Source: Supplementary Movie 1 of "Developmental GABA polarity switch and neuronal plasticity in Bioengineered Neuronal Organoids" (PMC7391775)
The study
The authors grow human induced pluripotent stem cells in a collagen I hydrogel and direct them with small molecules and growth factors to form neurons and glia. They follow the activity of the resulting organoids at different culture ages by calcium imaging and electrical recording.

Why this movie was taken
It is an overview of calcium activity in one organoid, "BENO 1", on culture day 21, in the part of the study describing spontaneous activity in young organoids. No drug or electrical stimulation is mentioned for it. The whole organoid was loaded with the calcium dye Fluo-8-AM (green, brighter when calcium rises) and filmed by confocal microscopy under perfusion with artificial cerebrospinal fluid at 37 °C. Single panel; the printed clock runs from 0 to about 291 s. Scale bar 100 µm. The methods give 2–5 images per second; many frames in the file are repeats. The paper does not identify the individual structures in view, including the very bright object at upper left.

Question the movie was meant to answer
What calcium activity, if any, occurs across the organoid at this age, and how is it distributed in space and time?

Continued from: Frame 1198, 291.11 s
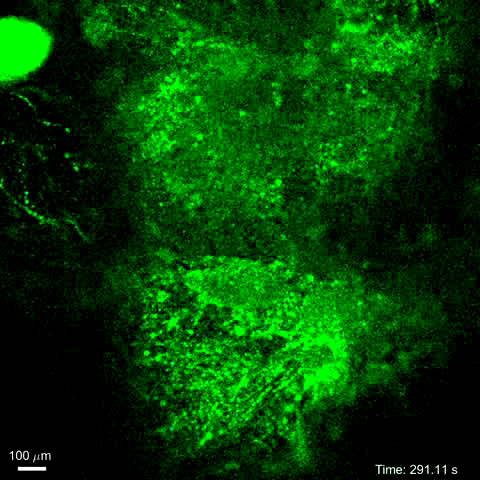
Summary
This organoid's human iPSC-derived cells carry Fluo-8, which reports cytosolic calcium. Twice, without stimulation, the same groups of cells raised their calcium together. In the first burst the far upper cluster rose from about 26.7 s, the dense patch of the lower territory at 27.7 s, and at 28.2 s a lens-shaped cluster, the tissue between and thin branches joined within half a second. In the second, the patch rose at 122 s and all the others, including the far upper cluster, half a second later. The onset probably reflects neurons firing in bursts, with spikes opening voltage-gated calcium channels and synapses or gap junctions sharing the excitation.

Recovery was far slower: the lens-shaped cluster needed roughly 27 s after the first burst and 20 s after the second, as pumps and exchangers presumably cleared the load. A spot about 75 µm wide in the upper territory rose alone from 116.6 s over about 2 s, fell by half by about 123–124 s, and reached baseline near 140 s. One cell-sized site in the streaked field fired at about 60, 119.6, 130.7, 174 and 265 s, as well as rising with the first burst. The groups rested until 291 s. Two intervals, 94 s and at least 169 s, suggest irregular triggering.

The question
Spontaneous activity clearly occurs at day 21, on three scales: two shared bursts (onsets 28.19 and 122.47 s for most cells), one local event (116.6 to about 140 s), and repeated firing at one cell-sized site. It is confined in space: selected clusters and their branches rise, while most of the streaked, somata-rich field and the beaded strands stay near baseline. Group activity is sparse in time, with long rests (about 57–116 s and 145–291 s) broken only by single-cell-scale events. The authors' label for this movie is "partial GDP-like events". In neonatal rodent hippocampus, such giant depolarizing potentials are network bursts driven by depolarising GABA with glutamate, starting when local excitability crosses a threshold (PMC5572250). The restricted, irregular bursts here are compatible with that, but calcium alone shows neither the transmitter nor the membrane voltage. Saturation hides peak sizes and repeated spiking in the cores, faint single-cell events may be missed, and cell identity and coupling are not shown.

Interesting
1. The leading site differed: the far upper cluster, about 1.1 mm away, led the patch by about a second in the first burst but not in the second. A network that several sites can ignite, or a common hidden input, would explain this. Confidence is moderate for a functional link, low for the changed order, because there are two events and the second lag is a single image. Faster imaging, with cutting of the intervening tissue and separate block of sodium channels, GABA-A and glutamate receptors or gap junctions, would test it.

2. One streaked-field site fired again and again without starting a burst, except that its 119.6 s event came about 2.5 s before the second. It may be an intrinsically active young neuron with few outputs. Confidence is high that it fired, low for its identity and for any triggering role. Patch recording and single-cell stimulation would help.

3. The second burst was weaker in the lower domain. The unsaturated tissue between the clusters rose about a fifth less, and the lens-shaped cluster and patch recovered sooner, whereas the far upper cluster changed little. Incompletely recovered synapses or fewer recruited neurons could explain this. Confidence is moderate for the difference, low for the cause. Paired stimulation at varied intervals, with a lower-affinity dye, would test it.

